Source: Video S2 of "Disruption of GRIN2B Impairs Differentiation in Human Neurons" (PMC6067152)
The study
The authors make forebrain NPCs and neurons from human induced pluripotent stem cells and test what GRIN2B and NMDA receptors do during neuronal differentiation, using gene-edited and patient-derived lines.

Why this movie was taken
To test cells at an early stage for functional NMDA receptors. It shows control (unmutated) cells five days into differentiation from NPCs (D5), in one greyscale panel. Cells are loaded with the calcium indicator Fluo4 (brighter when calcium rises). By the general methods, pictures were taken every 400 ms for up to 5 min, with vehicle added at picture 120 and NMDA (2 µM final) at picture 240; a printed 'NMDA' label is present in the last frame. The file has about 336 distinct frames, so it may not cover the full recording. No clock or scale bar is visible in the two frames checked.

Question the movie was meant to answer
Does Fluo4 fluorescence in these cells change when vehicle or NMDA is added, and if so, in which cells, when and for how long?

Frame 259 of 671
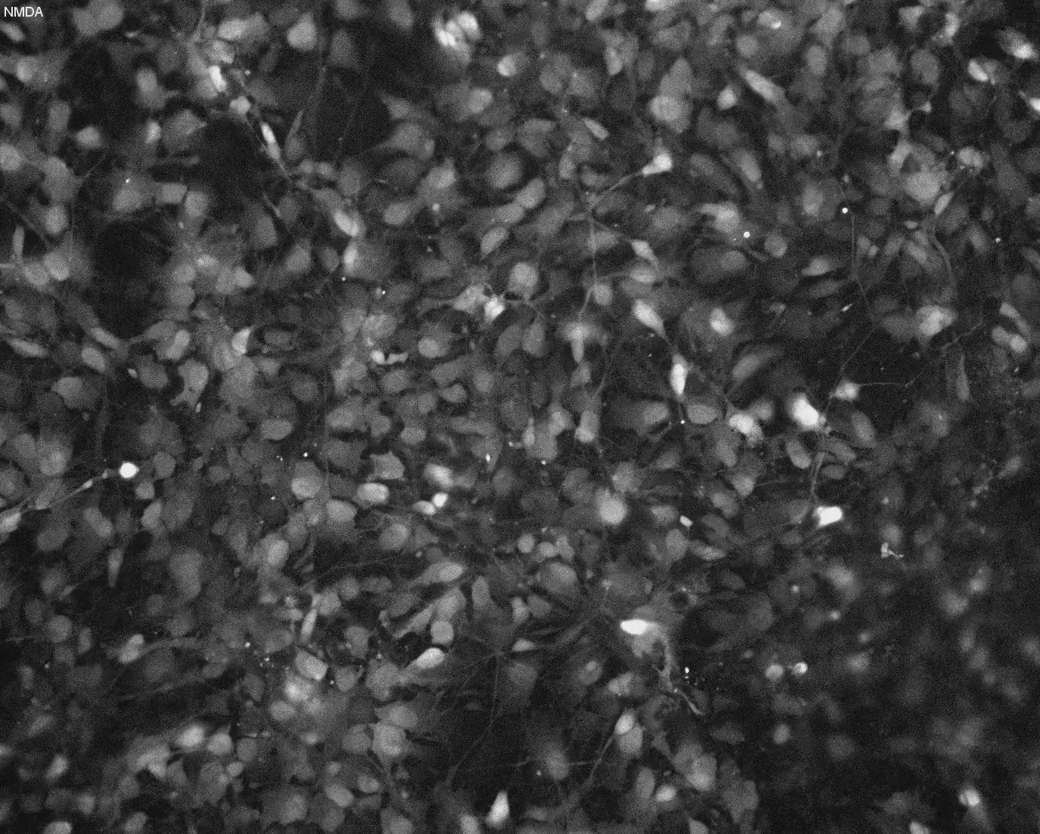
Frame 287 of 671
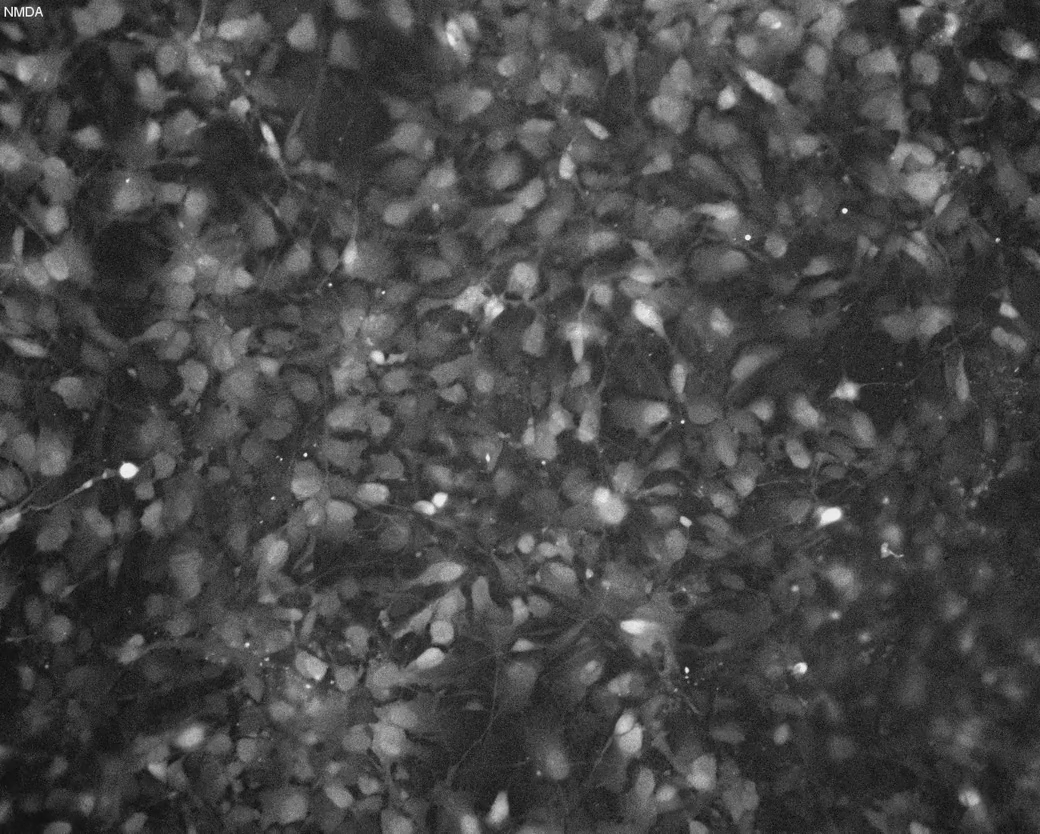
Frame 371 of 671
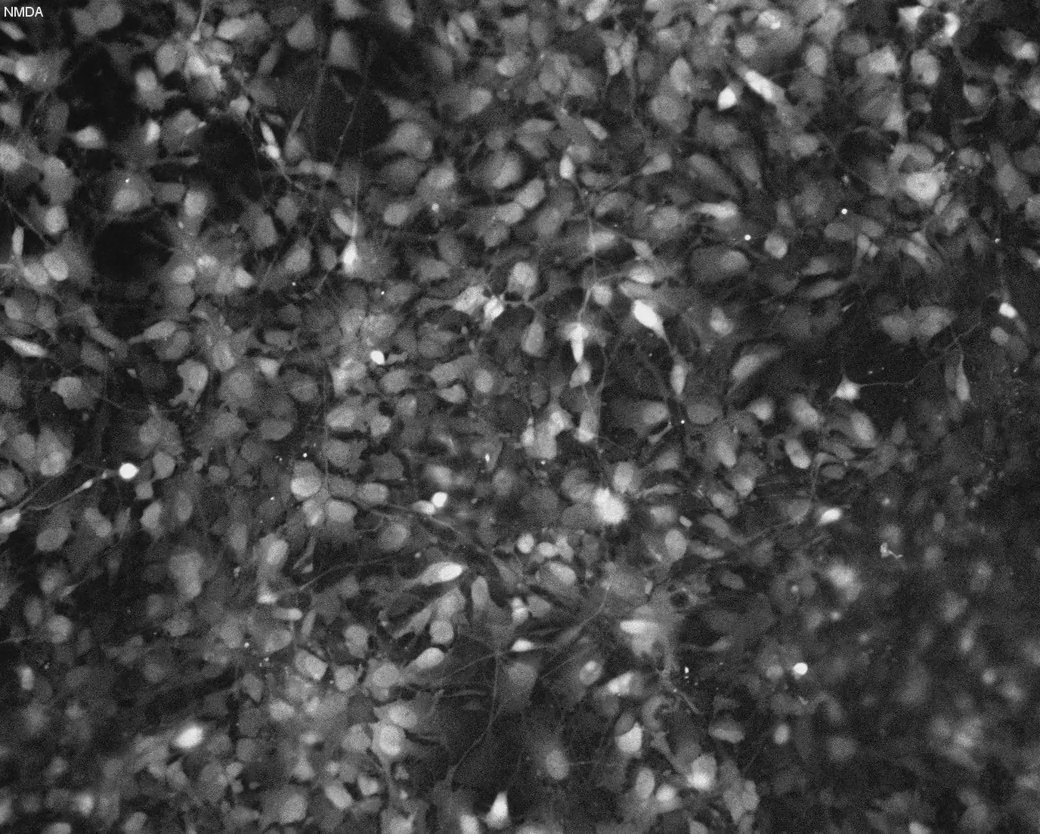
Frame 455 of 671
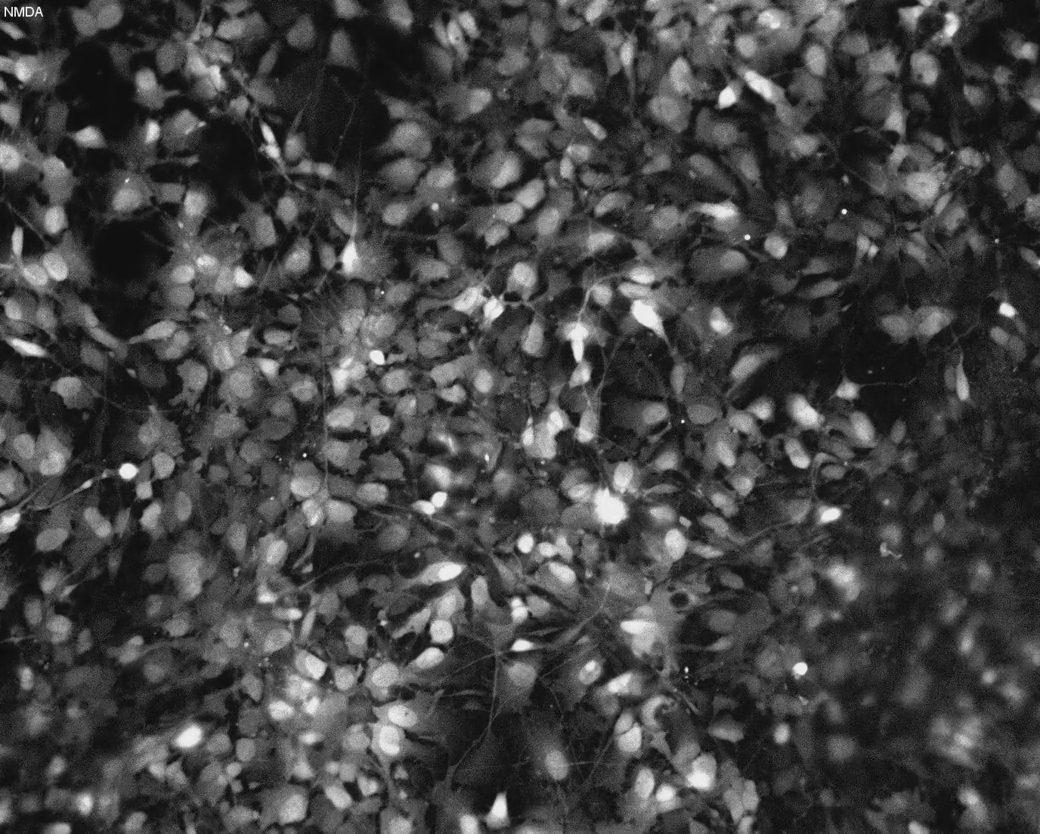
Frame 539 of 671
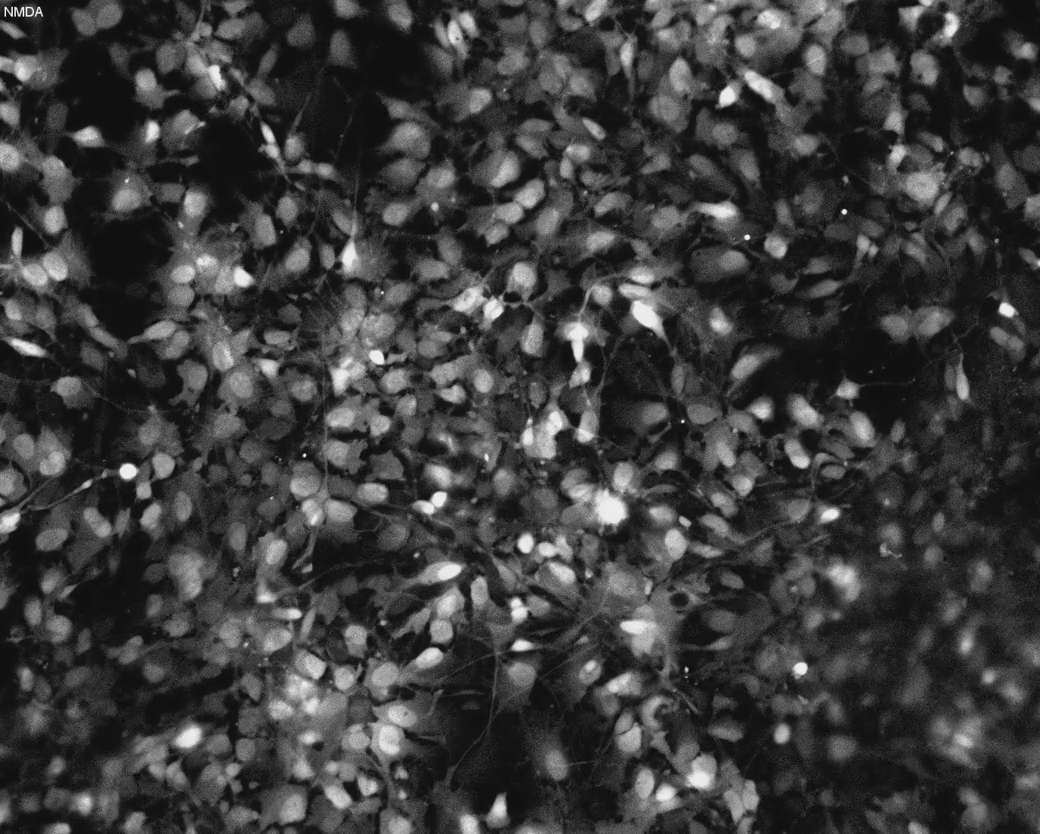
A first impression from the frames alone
A slow culture-wide calcium rise follows the fast NMDA response as a separate second phase. Seen: after the early responders have mostly decayed, the bulk of the culture, including compact cells that did little in the first 20 s, climbs over tens of seconds to a plateau while the gaps darken and debris stays constant. Established: fast receptor entry should begin with agonist arrival, so a long delay is not the simplest prediction for direct gating. Inference: the first phase may be direct NMDA receptor entry in young neurons. The second may be a community response driven by released ATP or glutamate, extracellular potassium, gap junctions or store-operated entry. The notes report a similar, later gain in undifferentiated progenitors, so scoring only the late or average signal could mistake it for receptor function. Continued loading of residual Fluo4 ester is a rival, because it would also brighten cells and darken gaps.

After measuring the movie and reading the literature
Delayed second calcium rise after NMDA is real
After NMDA is added to five-day human neural cells, some cells flash at once and fade, and then most cells in the one field filmed brighten slowly over about 80 seconds; the paper's own graph already shows this two-step shape without explaining it.

What is missing comes first: nothing here can test the cause. There is no NMDA receptor blocker, no calcium-free medium and no second vehicle addition followed long enough, and each condition is one field.

The observation itself holds. In the five-day culture 109 of 418 cells brighten well above baseline within 12 seconds of NMDA, and 65 of these lose over half the gain by about 20 seconds. From 20 seconds to 80-110 seconds, 89% of the 418 rise, with half the gain at 53 seconds and the peak near 96. Cells whose flash had faded gain as much (24.9 units) as the 309 that never flashed strongly (24.6). Peak times fall into two groups with little between; onset times were not fitted freely, so a clean gap in onset is not shown.

The movie exaggerates the effect. Each addition, vehicle included, throws a haze that jumps, relaxes and swells. Its decline darkens the gaps, and total brightness falls while cells stand out. Without background subtraction 61% of cells still gain more than five units, against 92% with it; sharp specks neither brighten nor sharpen. In the matched window NMDA exceeds vehicle in 91% of cells. Against this, a smaller hump follows vehicle too, that window lasts only 48 seconds, and floor clipping before NMDA leaves the size of the early group uncertain: 83% of cells rise early if measured from that clipped level.

Elsewhere the pattern is suggestive. Progenitors show a delayed rise (61% of 149 cells), as does one GRIN2B-deficient culture (67% of 361; RD by Figure 6, LOF by file title). Three other three-week cultures rise at once, though 22% of 466 control cells also keep rising after 20 seconds. In the two delayed movies the brightest pixels also swell in the vehicle period, so NMDA is less securely the cause there.

An indirect community response fits best, at under even odds. Slow direct entry and a response to fluid addition remain. No wave or link to early responders appeared, in a test without a positive control.

The paper already prints the shape: Figure 2G shows peak, dip and slow climb at day five, while its text says only that calcium entered and day five responded more. Its axis in seconds appears to count 0.4-second pictures. What this analysis adds is the per-cell independence of the two phases, and a caution against reading late signal as each cell's receptor function.

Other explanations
1. Direct but slow NMDA receptor signal (few receptors, 2 uM agonist, slow accumulation or incomplete mixing), about 25%. For: low dose; small influx can integrate slowly; 83% of cells show some early rise against the clipped pre-NMDA level, and 44 of 109 early responders never decayed by half. Against: 196 of 418 cells stayed near or below baseline for the first 5 s, and their median trace is flat to about 15-20 s (a check plot; not tested cell by cell); late gain does not follow early gain. Untested: dose series, blocker.

2. Response to fluid addition or mixing, not NMDA, about 20%. For: the vehicle window is 48 s, shorter than the 53 s half-time; a smaller hump follows vehicle in D5, and in the brightest pixels of mmc7 and NPC; NMDA is a second addition on top of the first. Against: in the matched window cells fall after vehicle and rise after NMDA in 91% of 418, with three D21 lines showing no delayed median rise after the same handling. In NPC and mmc7 this rival is not excluded.

3. Continued Fluo4 loading or drift, about 5%. Against: cells dim before NMDA (30 to 21), then rise, plateau and decline. In NPCs the signal drifts up before NMDA (Fig 2G), so there it is not excluded.

4. Focus, contrast or haze as the whole cause, about 5%. Against: specks do not brighten or sharpen and 61% of cells gain >5 with no subtraction. For: haze explains the gap darkening and part of the apparent rise.

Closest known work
NEAREST, opened: PMC6067152, the source. Fig 2G prints the same biphasic mean for D5 and a delayed rise for NPCs. Left as new: only the per-cell result (late gain unrelated to early gain in 418 cells, no spatial spread found) and the comparison across six movies.

PMC8661903 (opened, passages): human NPC-derived mature neurons, Fluo-4, NMDA, then MK-801. Same assay with a blocker, but one image every 1-3 min, so two phases could not be separated.

PMC8113295 (opened, passages): NMDA receptor calcium signalling in human stem-cell neural cultures; passages read do not describe a delayed phase.

PMC9313431 and PMC9604026 (abstracts only, not opened): delayed calcium deregulation after excitotoxic glutamate (100 uM in the first). Similar outline, different dose, age and meaning.

PMC11041787 and PMC3598966 (abstracts only): store-operated entry in human iPSC progenitors, and purinergic calcium signals in neural differentiation; they make those routes plausible, no more.

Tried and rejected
Whole-field brightness does not show the rise: the mean falls from 20 s on because haze declines. An unselected list of 785 specks mixed in cells; 103 sharp ones were used instead. Planar wave and distance-to-responder models found nothing, but were not tried on an artificial wave, so weak spread is not excluded. My earlier statement that the reader's refutation (continuous onsets) is not met was too strong: peak times show a gap, but onset times were not fitted freely across both phases. Searches found no two-phase NMDA response in human progenitors; they cover titles and abstracts only.

